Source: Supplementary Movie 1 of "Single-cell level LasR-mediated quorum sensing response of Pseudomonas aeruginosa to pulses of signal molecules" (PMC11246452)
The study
The authors trap Pseudomonas aeruginosa in a microfluidic mother machine, switch a quorum-sensing signal molecule (3O-C12-HSL) in the flowing medium on and off, and follow the response of single cells and of the population.

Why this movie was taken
It is an example of one growth channel during one signal-on/off period at 10 nM, the lower of the two concentrations tested. The cells are a lasI mutant of strain PUPa3, which cannot make this signal but can sense it. A plasmid carries an unstable GFP under the quorum-controlled lasB promoter, so brightness (grey on black) reports quorum-controlled GFP; cells with little GFP may be hard to see. Cells line up in a dead-end side channel about 25 µm long and 1.4 µm wide, grow, divide, and can be lost from its open end; which end is open is not marked. Signal is supplied for 6 h, then withdrawn. Images every 5 min at 30 °C; printed labels give time and signal state. No scale bar seen.

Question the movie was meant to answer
Does GFP fluorescence of individual cells change with the presence or absence of the signal, when, and how alike are the cells?

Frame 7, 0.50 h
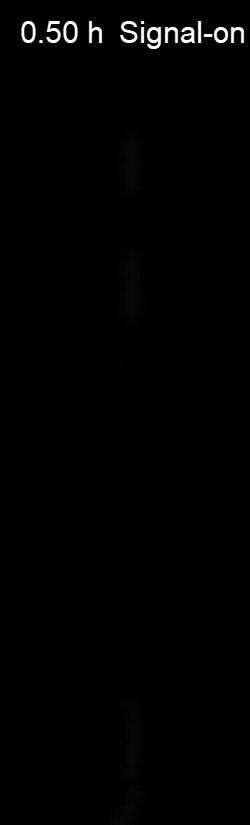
Pseudomonas aeruginosa normally takes a census with 3O-C12-HSL: LasI makes this acyl-homoserine lactone, it builds up as the population grows, and it binds the receptor LasR, which then folds stably, dimerises and activates promoters such as lasB, the elastase gene. These lasI mutants cannot make the signal but can still sense it, so the flowing medium sets their input while growth and division continue in the channel. Unstable GFP from the lasB promoter reports recent output, because proteolysis and dilution by growth remove old protein; the plasmid adds copy-number variation between cells. The experiment asks how fast, and how uniformly, cells switch on with 10 nM signal and off without it. That dose is close to the affinity of about 7 nM fitted for LasR in E. coli (PMC3742191).

The cells are probably just starting to respond. Two rods at one end stay barely detectable and steady for the first 20 minutes, a level that fits basal promoter leak or autofluorescence. Between 0.33 and 0.50 h both roughly double in brightness, and one or two cells near the opposite end first become detectable by 0.42 h, either by brightening or by arriving. Such a lag is expected, since LasR must bind signal and GFP must be transcribed, translated and matured. The dark stretch between them may be empty or may hold cells with too little GFP to see.

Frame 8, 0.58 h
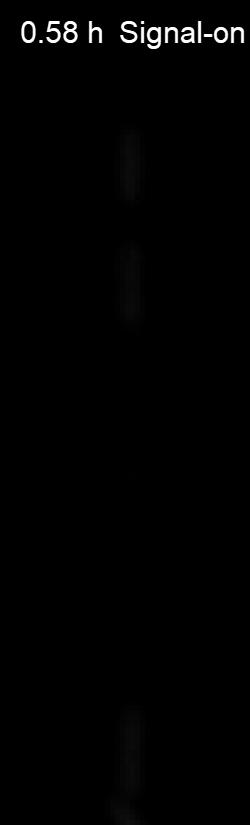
The cells keep turning on the lasB promoter. After a flat first 20 minutes this is a further rise in a row, and it is well above the earlier scatter: in five minutes the end rod farthest from the tilted cell and the rod near the opposite end brighten by about half, and the end rod's neighbour by about a quarter. Signal-bound LasR is therefore probably already driving transcription, and GFP made minutes earlier is now maturing faster than proteolysis and growth remove it. The smaller gain in the neighbour may be a real cell-to-cell difference, but at this brightness one interval cannot establish it.

At the opposite end, the rod has slid slightly outward, away from the dark stretch, and the cell beyond it has swung to a different tilt. A cell held by 1.4 µm walls could hardly do that, so this is probably near the channel mouth, where flow can turn it. Growth of unseen, GFP-poor cells in the dark stretch could be pushing, but the two rods at the far end barely moved and drift by flow is equally possible.

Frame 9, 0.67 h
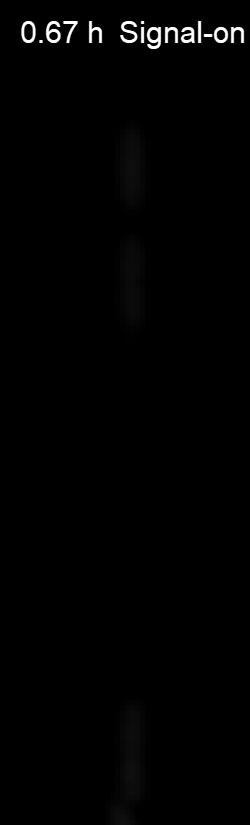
The cells are now making lasB-driven GFP faster than they destroy and dilute it. The end rod brightens by another third, its neighbour by about a quarter and the rod near the mouth by roughly a third or more, so the rise is steady and shared, though all cells remain very dim. In E. coli carrying LasR, the lasB promoter responds to signal almost at once and the reporter's own maturation and turnover shape the rise (PMC3742191). GFP maturation may therefore account for much of the lag here, although slow build-up of active LasR made from the native gene could add to it.

The gap between the two rods at the far end has narrowed as their facing ends extend toward each other. Elongation may contribute, but brighter GFP also makes faint cell poles visible, so I would not read a growth rate from it. The second rod shows a first faint dip at mid-cell, perhaps the start of constriction. The rod at the opposite end has stayed nearly in place, which gives no support to steady pushing by unseen cells.

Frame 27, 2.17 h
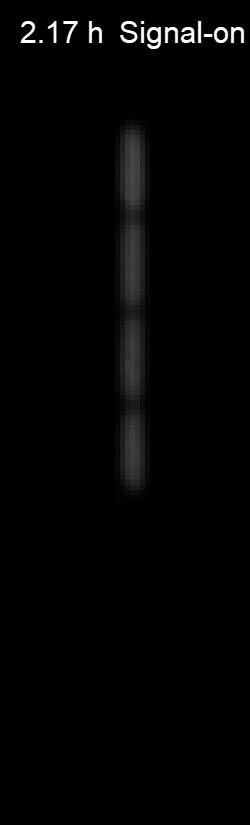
The lasB promoter is now strongly on: GFP rises steadily, about fivefold in the closed-end lineage over this interval, and reaches similar levels in every remaining cell. Because the cells also grow and divide, synthesis must be outpacing both proteolysis and dilution. With no plateau the response has not reached steady state.

The two rods at the far end each divide, the second before the end rod, and their four daughters then elongate. Division does not visibly dim them, as expected when GFP and plasmids are shared roughly in proportion to volume. The similar brightness suggests a fairly uniform response, though four cells from two lineages are a small sample.

The tilted cell disappears, then its neighbour constricts, shifts outward and is gone by 1.25 h, so the open end is almost certainly there. No hidden cells emerge from the dark stretch as GFP rises, so my earlier suggestion of GFP-poor cells pushing now looks unlikely. Flow or motility could explain the loss. The outer sisters also slide abruptly: the outermost moves away at 1.42 h, the other follows within five minutes and closes the gap between them, and the pair then shifts back and forth before growth brings all four cells into contact by about 2.0 h.

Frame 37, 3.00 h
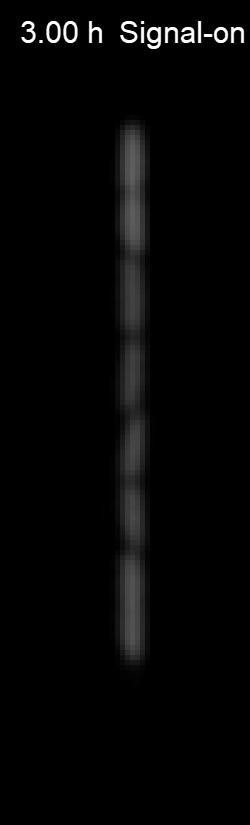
The clonal cells no longer respond so alike, although all see the signal. The closed-end lineage gains about 30% in lasB-driven GFP, the open-end cell about a quarter and its inner sister nearly a fifth, while the closed-end cell's own sister lineage gains only about 5%. In that lineage synthesis roughly matches proteolysis plus dilution, and this weakens my earlier reading of a fairly uniform response.

Only the inner pair of sisters differs clearly, the closed-end side being about 40% brighter; the outer sisters stay close. The two middle cells constrict first, around 2.4 h, and separate into four short cells. The closed-end cell follows, with a clear septum by 3.00 h, and the open-end cell only elongates. The lagging lineage lengthens most (about 65%, against about half in the closed-end cell), so faster dilution may contribute, but the difference seems too small to be the whole cause. Unequal plasmid or LasR inheritance could add to it. The closed-end cell probably also carries the older pole, but one pair cannot establish an age effect.

No cell is lost, so growth extends the file toward the mouth. Around 2.6 h everything beyond the closed-end cell also slips outward and returns within about ten minutes, too fast for growth.

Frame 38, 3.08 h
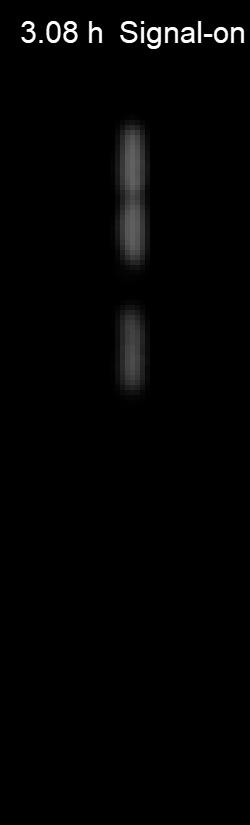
The channel abruptly loses most of its cells: four of the six present five minutes ago are gone, while the closed-end cell, now a nearly separated pair, and one dimmer cell remain. These four cells must have left rather than switched off, because even unstable GFP should not vanish within five minutes with the signal still on, and the survivors keep their brightness. Cells cannot pass one another here, so the remaining single cell is most likely the innermost of the four short middle cells, shifted toward the mouth and leaving a gap behind it.

Losing several neighbours at once suggests they were swept or slid out as a file, perhaps by flow or pressure at the mouth; motility or lysis is less likely but not excluded. If I have followed the divisions correctly, the second lineage is now entirely lost and all survivors descend from the original end rod. The closed-end pair still outshines the single cell, so their difference persists, but fewer cells now test it.

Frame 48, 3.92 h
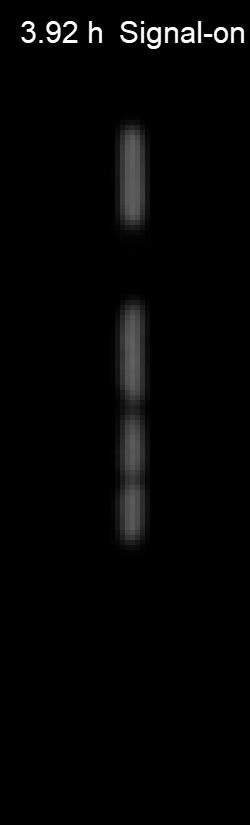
The cells keep the lasB promoter active while growth refills the file, and their GFP levels become more alike. The closed-end sisters finish separating and hold roughly steady GFP while each lengthens by nearly half, so synthesis must be replacing what proteolysis and dilution remove. The dimmer cell brightens, though it lengthens at least as fast as they do, so its gain probably reflects more synthesis rather than less dilution. This makes its earlier levelling off look like a temporary difference rather than a fixed one, as fluctuating expression or plasmid number could produce.

Growth first closes the gap. The dimmer cell's outer pole barely moves until contact at about 3.5 h, then it is pushed toward the mouth as it constricts into two similarly bright daughters. By 3.92 h the three outer cells have slid outward together, opening a gap too large for ten minutes of growth. Flow, pressure or motility could do this, and it supports the earlier loss as a file sliding out.

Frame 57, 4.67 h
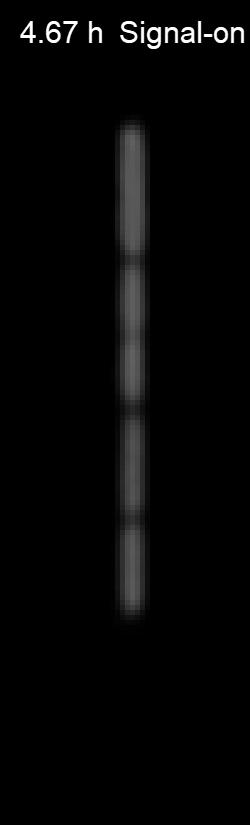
The cells hold lasB-driven GFP near a plateau while they grow, so with the signal still on, synthesis roughly balances proteolysis plus dilution. The balance differs between cells. The closed-end cell, which lengthens least (about 40%), stays among the brightest. The inner of the two newest sisters lengthens most (about 70%) and ends slightly dimmer than its neighbours, including its sister, which lengthens by about half. Faster dilution could explain this, but unequal plasmid number or promoter activity could too, and the differences are small.

The closed-end cell's sister begins to constrict by 4.42 h and has a shallow mid-cell septum at 4.67 h, so these two sisters no longer keep pace in the division cycle. Growth from both sides narrows the gap, then a small inward shift of the outer three cells closes it by 4.50 h. With the file now touching, further elongation carries the outer cells toward the mouth, and none is lost.

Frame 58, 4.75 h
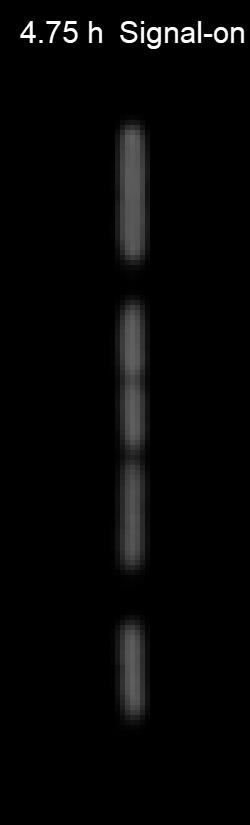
The file of cells comes apart and slides toward the mouth while their lasB output stays on its plateau. The closed-end cell keeps its place, the septating sister and the cell beyond it shift outward together, and the outermost cell travels more than twice as far. This opens one gap next to the closed-end cell and another inside the outermost cell. Growth pushing could move cells outward but would keep them in contact, and each cell lengthens only slightly here. Flow or pressure acting most strongly near the mouth probably pulled them, although independent motility could also contribute. This resembles the slide near 3.9 h, but now the cells do not all move as one unit.

The septating sister's mid-cell constriction deepens, so its division cycle continues through the displacement. GFP stays nearly the same in every cell despite their new positions, as expected if all still sense similar signal, though five minutes is short for a response. No cell is lost, but the outermost is now more exposed to loss.

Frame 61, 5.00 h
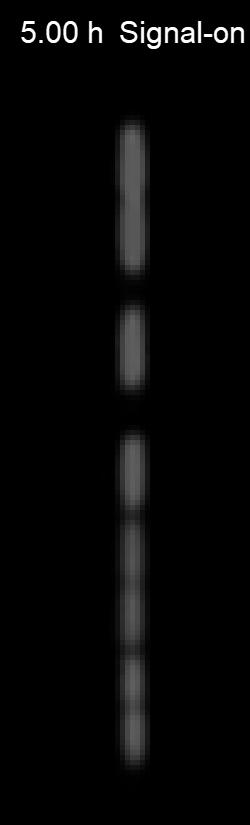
The file moves through a round of division without leaving its lasB plateau. The septating sister splits by 4.92 h into two similarly bright daughters, as expected if GFP is shared in proportion to volume. The two outermost cells, sisters born before 3.92 h, then constrict at mid-cell nearly together, the outer one slightly first, so they stay roughly synchronous although the inner remains the dimmest. The closed-end cell has only a slight mid-cell notch, so it trails the sister that has already divided. Signal response and division timing therefore do not track each other simply here.

The middle cells first slide outward to meet the outermost cell, which barely moves until they touch. The new outer daughter then travels with this group, while its sister stays put and a gap grows between them. Growth cannot open that gap, so flow, pressure or motility probably helps once division has broken their connection. No cell is lost.

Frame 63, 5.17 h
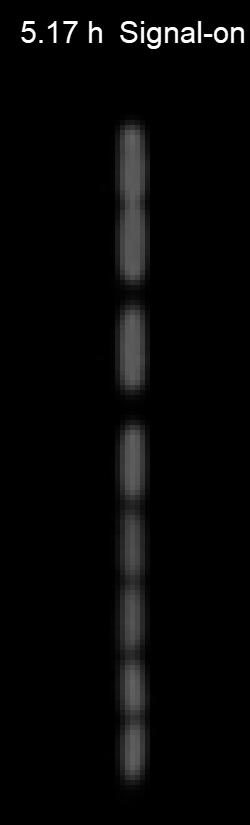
The cells divide while their lasB output stays on its plateau, and each division passes the mother's GFP level to both daughters. The two outermost sisters now split almost together. The outermost cell's two halves separate slightly more clearly than those of its inner sister. The inner pair stays somewhat dimmer than the outer pair, with little difference within either pair. Each pair probably shares its mother's GFP, LasR and plasmids about evenly, so differences between lineages outlast division, at least briefly.

The closed-end cell's notch deepens into a mid-cell septum, so it is following the others into division. It lengthens by roughly 8%, as much as the cells beyond it, so it lags in the timing of division rather than in growth.

The outer five cells also lengthen as a file by roughly 8%. The inner end first moves inward, then the outer end moves toward the mouth, narrowing the gap between the two middle sisters. Growth could account for most of this expansion, with a small drift setting its direction. No cell is lost.

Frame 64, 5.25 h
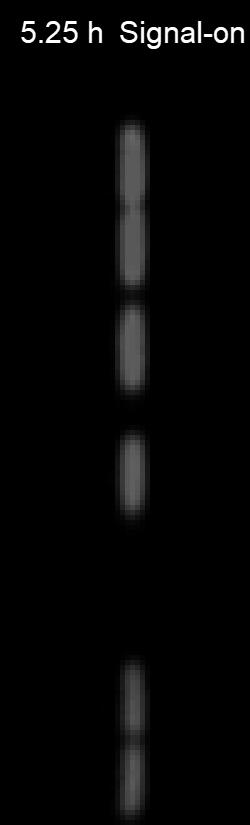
The file loses its two outermost cells while the remaining cells keep lasB-driven GFP on the plateau. Cells cannot pass one another here, so the missing ones are almost certainly the brighter pair at the mouth. The two cells now there are most likely the dimmer inner pair: their length and GFP fit it, whereas the shorter outer pair would have had to lengthen by about a fifth in five minutes. If so, this pair slid outward by about two cell lengths, leaving a gap of similar size that growth could not open. Flow or pressure near the mouth probably pulled them, and motility remains possible. As at 3.08 h, loss follows position in the file rather than lasB output, so it changes which lineages remain to be sampled.

Deeper in the channel, the pair's inner neighbour moves outward only slightly and the next cell stays put. The closed-end cell lengthens by about 3% and its septum sharpens a little, so its division continues undisturbed.

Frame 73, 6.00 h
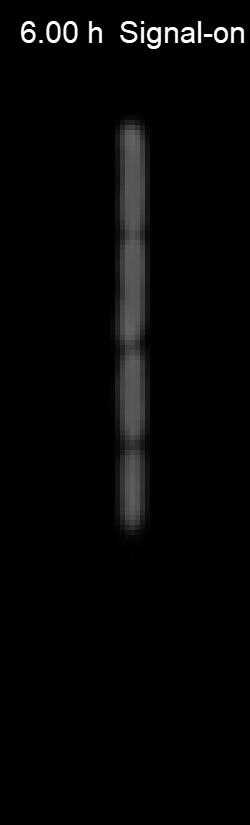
The remaining cells reach the end of the 6 h signal supply with lasB-driven GFP near its plateau and at similar levels in all four. Some of that uniformity comes from loss: the dimmer pair at the mouth is gone by 5.33 h, probably swept out, so the sample no longer contains them.

Growth is much less even than GFP. The closed-end cell's two halves, now separated by a clear boundary, lengthen by roughly 35% and 45% with steady GFP, so they are still making it in step with growth. The third cell lengthens by only about 15% and also holds steady. The outermost lengthens by no more than a tenth yet dims by about a tenth while the signal is still on. So little growth should leave it brighter if synthesis were unchanged; instead synthesis has probably slowed in this nearly arrested cell, or proteolysis has gained on it. Dilution alone therefore cannot explain GFP differences between cells here.

The elongating inner cells push the third cell outward, and the outermost moves only once contact is made at about 5.83 h. This is steady growth-driven pushing, unlike the earlier abrupt slides.

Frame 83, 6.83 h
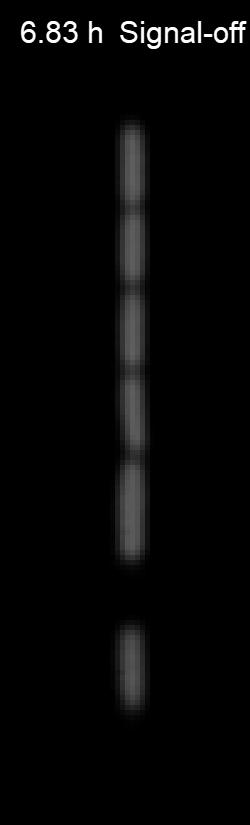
The cells keep making lasB-driven GFP well after the signal is switched off, so the system has not yet registered the withdrawal as a clear loss of output. GFP stays near its plateau at first and is only slightly lower in most cells by 6.83 h, a change too small to time. The two inner lineages lengthen by about half while their summed GFP rises by about a quarter, so synthesis still exceeds proteolysis; had it stopped, growth alone would have cut their GFP by about a third. Other work finds that LasR and its signal dissociate readily (PMC3742191), so hydrophobic signal lingering in membranes or device walls is a likely reason for persistence, while existing mRNA and maturing GFP add delay.

Growth also continues. The closed-end cell's neighbour divides first, visible by 6.17 h, and the closed-end cell follows by about 6.5 h; each leaves two similarly bright daughters. The two outer sisters still barely elongate, but they differ: the inner of them holds its GFP, while the outermost loses about another tenth. Inner growth mostly pushes the file outward, but the outermost cell slides away abruptly after 6.67 h, probably drawn by flow at the mouth.

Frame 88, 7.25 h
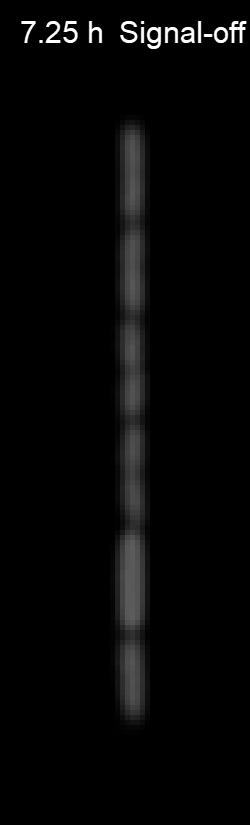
Withdrawal of the signal now shows as falling lasB-driven GFP, but mainly in the cells that are growing. The lineage next to the closed-end pair lengthens most (about 23%) and dims most (about a fifth); the closed-end sisters lengthen by about 20% and dim by about 15%. The cell beyond them lengthens by about 5% and stays as bright, so it now stands out, and the outermost cell also hardly grows and dims only slightly. In both growing lineages the summed GFP, which was still rising before, now stays level, so the fading matches dilution by growth. Synthesis and proteolysis must then roughly cancel: new GFP still replaces what proteolysis removes, but no longer fills the added volume as active LasR declines. The slow cells may likewise still be making GFP, or degrading it slowly; fluorescence alone cannot separate these.

The two dimming middle sisters constrict by about 7.1 h, roughly an hour after their own birth, and both are clearly notched by 7.25 h. Growth steadily pushes the bright cell outward, closing the gap by about 7.17 h. The outermost cell barely moves until then, and none is lost.

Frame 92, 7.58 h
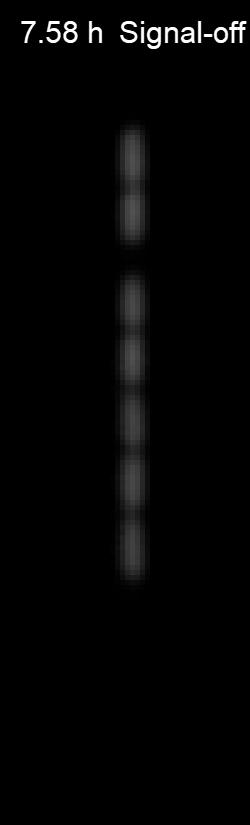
Without signal, lasB-driven GFP keeps falling in the growing cells, while the non-growing bright cell holds its level until it is lost. By 7.50 h the middle lineage lengthens by nearly a fifth and the closed-end lineage by about a tenth; both dim modestly, and their summed GFP still does not fall. The bright cell barely lengthens or fades, which supports dilution as a main route of decline. Because this GFP is unstable, that cell probably either still makes GFP or degrades it slowly.

The two closed-end sisters divide nearly together, about an hour after their own birth, so falling LasR output does not visibly halt the cell cycle. Each leaves similarly bright daughters.

The outermost cell is gone by 7.33 h as the file slides outward, opening a gap between the closed-end lineages too abruptly for growth. By 7.58 h the bright cell and its dim inner neighbour have also gone, probably swept out, while the cells behind them barely move. Losing the brightest cell lowers the channel's average and its spread without any regulatory change, so the decline must be read within lineages.

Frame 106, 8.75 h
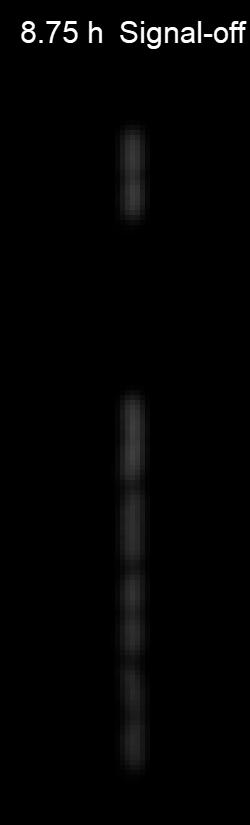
Without signal, lasB-driven GFP now falls in every remaining cell, and all of them are growing. The two closed-end sisters and the next two cells lengthen by roughly half to two-thirds. The outermost survivor lengthens most, by about 70%, and becomes the dimmest, falling by nearly half, as dilution alone would predict. The lineages differ in what lies behind the fading: the closed-end pair's summed GFP still rises by about a tenth, while that of the next two cells stays level. The closed-end pair, which stays brighter, is therefore probably still making slightly more GFP than it degrades, and the others only enough to replace it. Active LasR is probably running down rather than gone. The decline is gradual, with no sudden shut-off in any cell.

Division continues: the outermost survivor constricts from about 8.5 h, and the closed-end cell and the fourth cell have septa by 8.75 h, ahead of their sisters.

The two outermost cells slide out in turn and are gone by 8.42 h; one tilts at the mouth, supporting its position as the open end. By 8.75 h all but the closed-end cell have shifted outward together, too far and fast for growth, probably drawn by flow or by their own motility.

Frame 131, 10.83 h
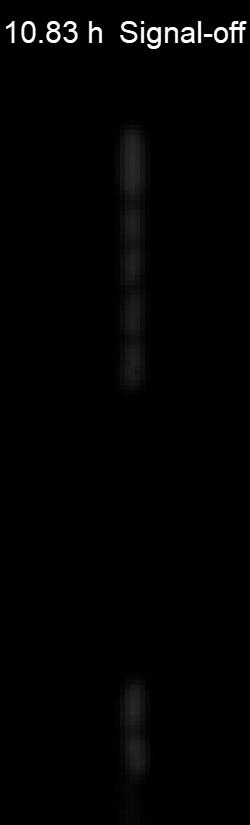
Nearly five hours after signal withdrawal, lasB-driven GFP has faded in most lineages but has not vanished. In the two inner lineages the summed GFP does not fall before about 10.2 h, so growth still accounts for the fading and synthesis must roughly replace what proteolysis removes. In E. coli this type of unstable GFP decays by about half per hour (PMC3742191), so a complete stop should have shown. The closed-end cell even holds its GFP while it lengthens by about a third to roughly 10.1 h; it then all but stops lengthening and begins to fade. Its neighbours lengthen more and fade from the start. Two sisters in the middle lineage lengthen similarly, yet one is clearly dimmer by 10.17 h, so unequal plasmids or expression also matter.

The cell cycle slows: the closed-end sister and the next cell have septa by about 10.67 h, roughly 1.8 h after the previous ones, versus about 1 to 1.4 h earlier.

The shifted file is back inward by 8.83 h, so outward flow alone cannot explain these slides. A dimmer cell that was not in the file also lies at the mouth, so cells can enter as well as leave. Growth then extends the file outward until, after 10.50 h, it breaks open. The septating pair now near the mouth is probably from the next inner cell, with several cells beyond it lost.

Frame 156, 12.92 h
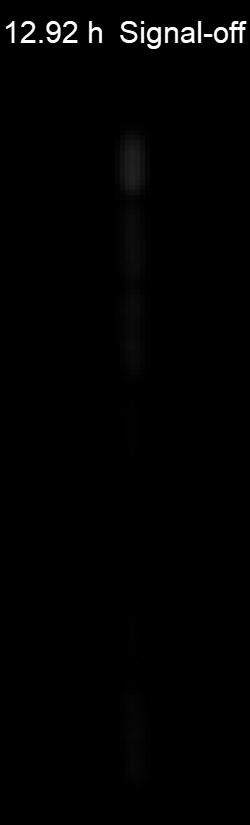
Nearly seven hours after withdrawal, the channel's lasB-driven GFP has mostly run down, and what remains is concentrated in a cell that has stopped growing. The closed-end cell neither lengthens nor divides. With no dilution its total GFP still falls by about a third by 12.1 h, so proteolysis, slow leakage or bleaching removes some; after that the loss nearly stops, and the cell shortens by about a fifth, which concentrates what is left. Its arrest could reflect age, damage or stress, and fading proteolysis would fit a cell running out of energy. Cells beyond it lengthen and fade toward the detection limit: its neighbour lengthens by about three-quarters but dims by about 60%, slightly more than dilution alone would give, so new synthesis there has probably become small.

The septating cells separate, and their daughters scatter. At 11.92 and 12.08 h even the closed-end cell's neighbour lies well out in the channel, yet it is back between these times, and a third cell joins it against the closed end by 12.17 h. Growth cannot do this, so cells move inward by motility or flow. Nearly GFP-free cells also become barely detectable farther out; they are far dimmer than the lineages seen so far, so some may have come in from the mouth. Dark gaps may hold cells, and later losses cannot be counted reliably.

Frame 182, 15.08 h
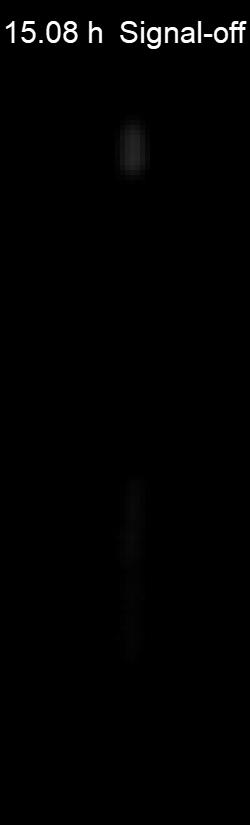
The channel's quorum response has now nearly run out, leaving one arrested cell that keeps its lasB-driven GFP while the others sit near the detection limit. The closed-end cell neither grows nor divides over these two hours. It shortens slightly while its total GFP stays level. Without dilution, only proteolysis should clear its unstable GFP, and it evidently does not outpace any synthesis. If ATP-dependent proteases do this work, as is usual for such tags, an energy-depleted or dying cell with an intact envelope could simply preserve old GFP. Its brightness is therefore weak evidence for continued LasR activity.

The dim cells are alive and growing. The two nearest the closed-end cell divide by about 13.3 to 13.5 h. From about 14.0 h the innermost then lengthens by more than half while its GFP falls only slightly, so it still makes a little.

The dim cells also move both ways, leaving and rejoining the closed-end cell repeatedly within five to ten minutes. At 14.83 h the innermost one lies against it alone and is back beside its outer neighbour five minutes later, while that neighbour hardly moves. Growth cannot do this, and bulk flow should carry both, so motility is the likelier cause. Most identities and losses cannot be followed.

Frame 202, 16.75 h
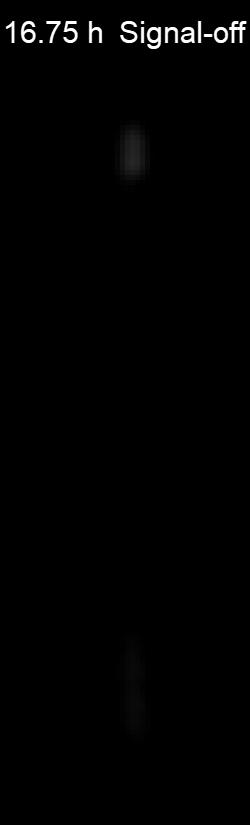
The growing cells have probably reached a low floor of lasB output rather than still switching off. Nearly eleven hours after withdrawal, the brightest of the dim cells neither fades nor stops growing. The innermost dim cell divides by about 15.6 h, and one daughter then nearly doubles in length and constricts again by 16.75 h while staying about as bright. Dilution alone would have halved its GFP, so it is still making some. Its level is about three times that of the cells before they responded to the signal, so basal leak alone may not explain it; residual active LasR or remaining signal is possible. The other daughter grows too but fades by nearly half by 16.4 h, so even this low output differs between sisters.

The closed-end cell still neither lengthens nor divides, and its GFP is nearly unchanged. This extends the evidence for arrest with very slow net GFP loss, but does not show whether the cell is alive.

The dim cells drift inward to about 15.5 h and then outward. One cell makes solitary trips to the closed-end cell, at 15.75 and 16.33 h, crossing about half the channel and returning within ten minutes while its neighbour stays near the mouth. A pressure change should move both, so motility is favoured. Fewer cells are visible at the end, probably through loss at the mouth.

